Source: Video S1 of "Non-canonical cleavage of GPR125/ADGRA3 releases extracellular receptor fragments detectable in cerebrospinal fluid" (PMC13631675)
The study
The authors examine whether and how GPR125 is cut into an N-terminal and a C-terminal fragment, and where these fragments are found, mainly in cultured human cells.

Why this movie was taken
To follow surface-labelled receptor in living, non-permeabilised cells. HEK293T cells transiently express human GPR125 with an extracellular N-terminal FLAG tag and an α-bungarotoxin binding site in extracellular loop 2. Cells were stained on ice with α-bungarotoxin Alexa Fluor 488 (loop 2, marking the C-terminal part), anti-FLAG plus Alexa Fluor 568 (N-terminal part) and Hoechst (nuclei). This file shows one channel only, in cyan on black; it is probably the α-bungarotoxin label, but the colour key is not given and the FLAG channel cannot be fully excluded. Spinning-disk confocal, 63x objective. In this experiment the 0 min image was taken at room temperature, then the chamber was heated to 37°C. No clock is printed and the frame interval is not stated. The white scale bar is probably 10 µm, as in the matching figure.

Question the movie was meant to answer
Where in the cells is the surface-applied label, and does its distribution change over time after warming?

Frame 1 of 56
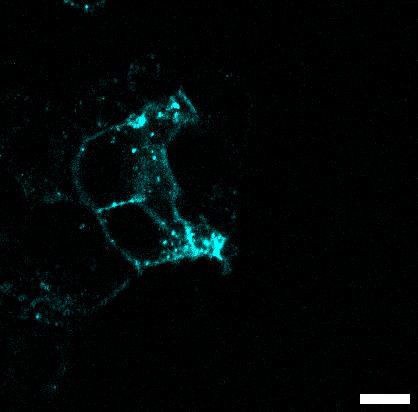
GPR125 is an adhesion receptor with a large extracellular N-terminal region joined to a seven-pass membrane domain. These HEK293T cells carry it with a toxin-binding site in extracellular loop 2. The paper's other channels of this same field show a second surface label and the nuclei, so the signal here is almost certainly α-bungarotoxin, marking the C-terminal part. The toxin does not cross intact membrane, so it tags only receptor exposed at the surface during staining on ice, when endocytosis is nearly stopped. In other work GPR125 internalises constitutively through clathrin [PMC12059339], so warming should let the tagged pool move inward.

At the start, two neighbouring cells display much of the receptor at the plasma membrane, which traces their outlines around nuclei. Their shared border is brighter than most of the outline, as expected where two labelled membranes lie together, though enrichment at the contact is also possible. A diffuse band beside the upper cell lies over a faint third nucleus, so it is probably a third cell cut obliquely; another nucleus beyond its far edge belongs to a neighbour with almost no toxin label. The densest label sits in patches at the cell ends, probably ruffled or folded membrane or receptor clusters.

Discrete puncta already lie inside the outlines, and about half also carry the N-terminal FLAG label. Some receptor has therefore probably been endocytosed during handling or at room temperature, although a single optical section cannot exclude surface clusters. This frame is thus not a purely surface-labelled baseline.

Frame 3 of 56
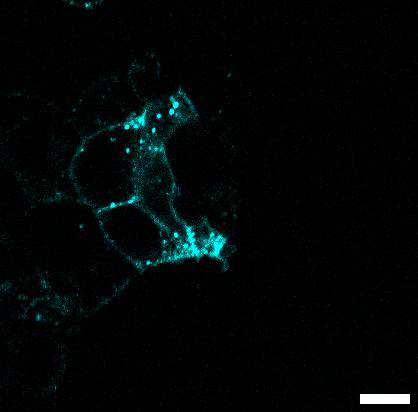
The cells are now moving part of the tagged receptor as discrete, mobile packages while much of it stays at the plasma membrane. In the upper cell, the puncta have rearranged, and its dense marginal patch now shows separate round spots along its inner side. Spots on the shared border have barely moved over the same interval. This contrast favours the earlier reading that many of the inner puncta are endosomes, probably moving on microtubules and fusing as warming speeds up membrane traffic. Tracks are too sparse to follow each spot or show net inward movement.

The outlines and the border between the cells remain labelled, so any internalisation so far is partial. The diffuse band beside the upper cell has gained a sharper edge, probably as the third cell's margin comes into the plane, because that cell's nucleus also becomes clearer. Because heating can shift focus, the patch's apparent break-up may partly reflect a different optical section rather than new vesicles forming.

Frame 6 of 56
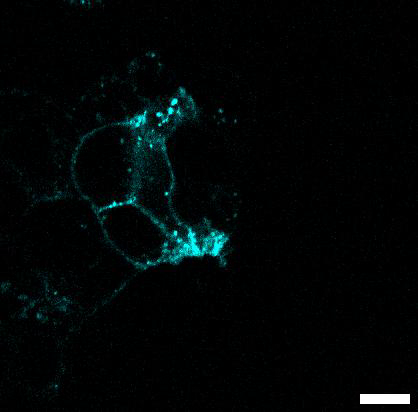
The cells keep shuttling receptor-bearing packages while most label stays at the plasma membrane, with no clear net shift inward. In the upper end, a few large, bright puncta stay close together as smaller ones regroup, leaving a short chain beside them. This fits endosomes that move over short distances, tether and perhaps fuse or sort cargo through tubules, although neither process is resolved here. A punctum inside the upper cell's outline brightens and fades, so it is probably crossing the thin optical section rather than gaining or losing receptor.

A new spot sits just inside the far edge of the diffuse band and holds its place, as a newly formed endosome or a membrane cluster could. The bright spot on the shared border now looks like several smaller ones, so clusters there are rearranging after all, perhaps before uptake. The lower cell's bottom edge has softened and rounded, from altered shape or focus; loss of surface receptor cannot be inferred.

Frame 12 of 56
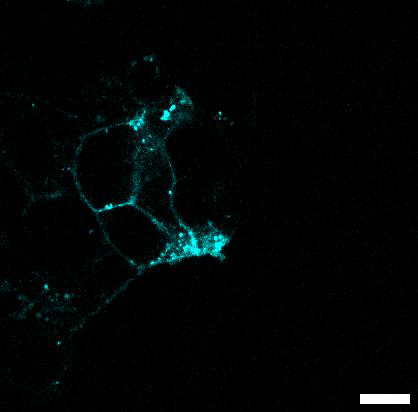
The cells are gathering tagged receptor into fewer, larger packages, while the plasma membrane remains labelled. In the upper end, separate large puncta draw together step by step until two or three touch as one lobed mass. Endosomes that cluster or fuse would do this, but touching vesicles cannot be told from merged ones at this resolution. A bright punctum near the upper cell's membrane shows once and is gone by the next frame, so some carriers move quickly or cross the optical section.

The lower patch has become more granular, with round spots lining its inner side toward the lower cell, while the thin protrusion at its outer tip shortens. Continuing uptake from folded membrane and ruffles being drawn in would fit, although focus may contribute. The spot beside the third cell's far edge, first slightly inside it, now lies on the membrane line and stays there. It may be a vesicle docking or a surface cluster; it is not an endosome travelling inward. The large dark interiors remain almost empty because nuclei fill them, confining endosomes to the cytoplasm at the cell ends.

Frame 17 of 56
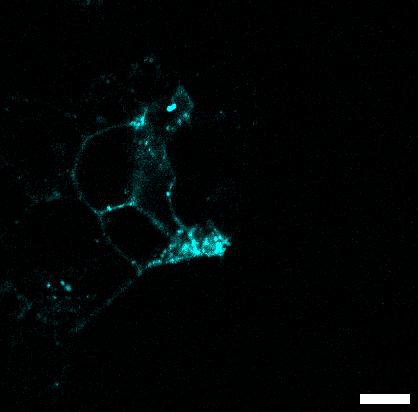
The cells keep rearranging their receptor-bearing endosomes without emptying the plasma membrane. In the upper end, the lobed mass comes apart into separate puncta, then two bright ones stay paired and end as a single elongated body, with smaller spots along the nearby margin. The earlier gathering was therefore at least partly reversible clustering, not completed fusion. The present pair may be tethered or fusing; the loss of neighbouring spots could mean merger or movement out of the optical section.

At the lower patch, the protrusion on the outer tip disappears and the patch's lower edge straightens, as if ruffled membrane were withdrawing into the cell end. The faintly expressing neighbour near the lower cell now shows a few distinct puncta where its label was more scattered, as sorting into endosomes would produce, though focus could contribute.

The diffuse band has widened as the upper part of its far edge blurred, which fits membrane cut more obliquely rather than receptor released into cytoplasm. The spot on that edge still stays at the membrane, and the shared border remains labelled, so uptake is still partial.

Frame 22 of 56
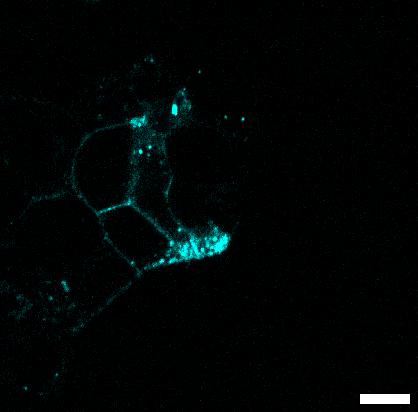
The cells now hold some of their tagged receptor in compact bodies that persist, while the plasma membrane stays labelled. In the upper end, the bright pair keeps together as one elongated body that turns and tightens. FLAG label stays with it, so N- and C-terminal parts occupy the same compact structure here. This strengthens the case for fusion or stable tethering over the earlier transient clustering. Two puncta within the third cell's band brighten early and then hold close together over its nucleus, as endosomes collecting receptor could, although entry into the optical section would look similar.

At the lower patch, the outer tip becomes smoother and brighter, so receptor-bearing membrane is gathering at the cell end, probably as the ruffles contract.

The shared border loses its distinct bright spot and becomes more even, and the spot on the third cell's far edge fades in place. Uptake or dispersal of surface clusters could explain both, but neither spot is seen moving inward.

The diffuse band clears in its lower part between two sharper edges while its nucleus becomes clearer, so the optical section is probably moving deeper into the third cell's body.

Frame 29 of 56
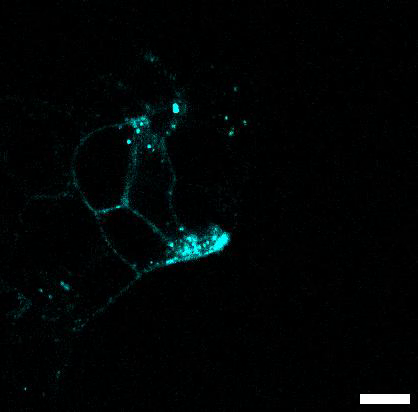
The cells keep a small set of receptor-bearing bodies in the cytoplasm and concentrate label at one cell end, without a visible collapse of the surface pool. The outer tip of the lower patch has become a smooth, dense cap where the membrane was ragged earlier. Contracting ruffles or receptor flowing into the cell end could do this, and the gain occurs while the cells' total label is falling.

A large punctum appears abruptly just inside the upper cell's border with the third cell, then holds its place as it becomes rounder and smaller. It probably arrived by fast transport or from outside the optical section, since no bud is seen leaving the membrane. In the third cell, the two puncta draw side by side, then one bright spot remains with a small companion, as docking and fusion could produce; one punctum leaving focus would look the same.

The compact body at the upper end still persists, which favours stable tethering or fusion. The third cell's interior has cleared further around its nucleus, and a neighbour's nucleus beyond the upper end is entering the plane, so the optical section is still shifting. The few isolated puncta beyond the upper end come and go around an almost unlabelled cell, as its own endosomes or attached label could.

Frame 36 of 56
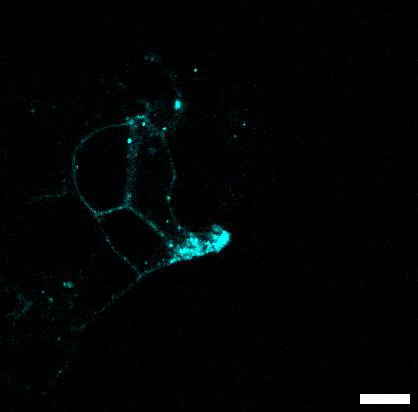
The cells keep moving their receptor-bearing endosomes while the plasma membrane stays labelled, with no steady inward build-up. Inside the upper cell, the large punctum by the third cell's border persists. A second punctum appears beside it late in the interval, touches it, and then only one round spot remains. Docking and fusion could do this, but the remaining spot is no brighter than before the contact, so the partner may simply have left the optical section.

The third cell's bright spot fades early to a faint blur in place, probably by leaving focus, which weakens the fusion reading I offered for it. New spots appear on that cell's far border and on the upper cell's outer side. The one on the far border stays with the membrane, like a surface cluster or docked vesicle.

The upper cell's end loses several puncta, and the lower patch looks less granular behind its dense cap, which persists. Dispersal or recycling is possible, but nuclei of neighbouring cells are entering the plane, so a focus or tilt change contributes. The compact body at the upper end still persists.

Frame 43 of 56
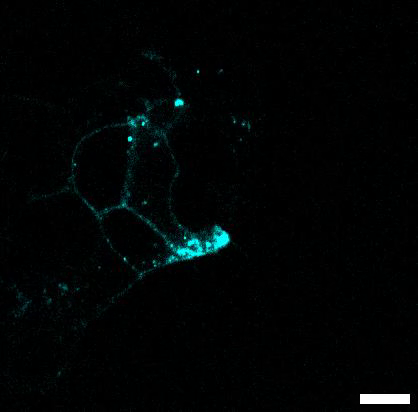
The cells continue to sort tagged receptor within local groups of endosomes, and labelled plasma membrane still outlines them. In the lower cell, a few small puncta collect just inside the margin beside the dense patch, and the patch again resolves into rounded bodies with dark gaps. Receptor taken up from folded membrane into nearby endosomes would produce both, although focus could also sharpen them.

In the third cell, the faint blur sharpens into a distinct punctum at nearly the same place, dims and sharpens again. FLAG label is still present there, so its earlier fading was probably a shift out of the optical section, not loss of receptor. The spot on that cell's far border fades in place, so dispersal, uptake or defocus remain possible.

The large punctum by the upper cell's border and the compact body beyond it both persist, the latter turning as it goes. In the faint neighbour, the one prominent body stays in place while it loosens and dims and small spots show nearby, as an endosome cluster relaxing could. None of this adds up to a steady inward shift.

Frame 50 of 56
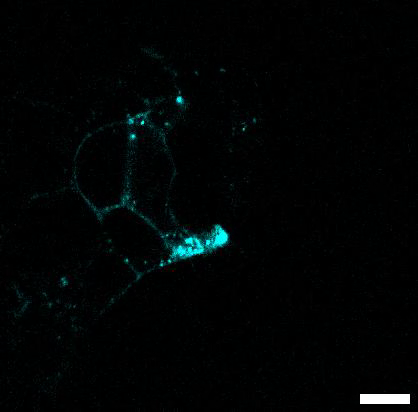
The cells keep moving receptor between surface-associated spots and small endosomes, and part of the labelled outline now weakens. Along the lower cell's side facing the faint neighbour, the continuous membrane line becomes beaded, then is largely lost in its middle by the end, leaving a few puncta. Gathering of receptor into clusters followed by uptake could do this. However, other borders also dim or blur, so focus drift or bleaching probably contributes, and net internalisation is not shown.

Near the three-cell junction, a punctum inside the third cell is briefly a pair, then disappears. Soon afterwards one or two spots lie against the border and fade, suggesting short-lived carriers near the membrane, though their identity cannot be followed. The third cell's upper punctum also vanishes midway, so its return was temporary.

In the faint neighbour, the prominent body persists and tightens again, so it behaves as one stable cluster that changes shape. The upper cell's large punctum and the compact body persist, as does the dense patch.

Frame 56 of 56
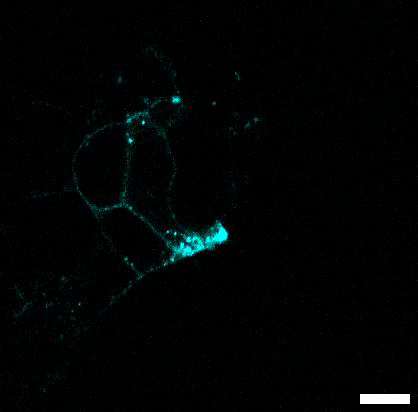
The cells end the movie with much of their tagged receptor still at the plasma membrane and in the dense patch, and a smaller share in puncta, probably endosomes. Along the lower cell's side facing the faint neighbour, the weakened membrane recovers only in part: its middle stays faint and partly spread out. Oblique cutting of that membrane probably contributes, but local loss of receptor, with bleaching, also remains possible. The border between the upper and third cells sharpens, as it would if it now stands more upright in the section.

Two small puncta are distinct in the third cell beside the dense patch and stay there, as endosomes formed from the folded membrane could, though no budding is seen. The upper cell's large punctum changes shape and shifts slightly along the border, so it persists without moving deep inside. The compact upper body dims abruptly to less than half its brightness, then brightens again at the end, while FLAG label marks the same place throughout. It probably left and re-entered focus rather than releasing its receptor. The faint neighbour's prominent body fades.

Overall, warming is followed by local, partly reversible rearrangements but no clear wholesale internalisation; slow uptake balanced by recycling remains possible.

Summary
Surface-applied label, almost certainly α-bungarotoxin on loop 2 of GPR125, tags receptor exposed during cold staining; warming then lets membrane traffic redistribute it. No clock is given, so times are frame numbers. At frame 1 the cells display receptor along their plasma membranes, in dense patches at cell ends and in puncta that are probably early endosomes. By frame 12 several puncta at the upper end have gathered into a lobed mass. This separates and re-forms as a compact body by frames 17 to 22, which lasts to frame 56 apart from a brief dimming (frames 52 to 55). At the lower patch, a protrusion on the outer tip withdraws by about frame 16 and the tip becomes a smooth, dense cap by frames 25 to 29. Meanwhile the optical section moves: nuclei of the third cell and of neighbours come into the plane. By frame 56 total label in the cell group has fallen by about half, but unevenly: by about 55% at the border shared by the upper and lower cells and about two-thirds at the third cell's far border, against about a quarter in the patch. The patch's share of the label rises from 36 to 52%, although its bright core does not grow.

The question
The movie answers partly. The label lies at the plasma membrane, in dense cell-end patches and in probable endosomes, some already present at frame 1. Its distribution does change: puncta regroup, outlines fade unevenly, and label becomes relatively concentrated in the lower patch. Puncta outside the patch do not become more numerous or carry a larger share of the label, so net inward movement is not shown in this plane. Constitutive clathrin-mediated uptake of GPR125 is known from other work [PMC12059339] and could be masked here by recycling, bleaching and the shifting section; bright patches are also saturated. In the paired channel, FLAG is already mostly punctate at frame 1. About half of the toxin puncta carry FLAG at both the start and the end, so this field shows N- and C-terminal labels both together and apart, without a clear progressive separation.

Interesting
1. The lower patch loses its protrusion and faint fringe while its outer tip becomes a dense cap, even as total label falls. Receptor could be collecting in contracted, folded membrane or in a recycling compartment. Confidence is moderate for the change, low for its cause. Z-stacks with Rab11 and a membrane dye, plus acid stripping or quenching of surface label, would separate these.

2. The border shared by the upper and lower cells shortens from about 8–9 to 5–6 µm (if the bar is 10 µm) as the three-cell junction shifts. Because the third cell's nucleus comes into the plane over the same period, a changed optical section is a leading explanation, though cells may also exchange contacts. Confidence in a real contact change is low. Volume imaging with a membrane marker, comparing untransfected cells, would test this.

3. The compact upper body keeps both FLAG and toxin label to the end, whereas most FLAG puncta lack toxin from the start. It could hold uncleaved or still associated receptor in a stable endosome or junctional cluster. Confidence is low. Surface-label quenching, Rab5 and LAMP1 markers, and a cleavage-blocked receptor would distinguish these.

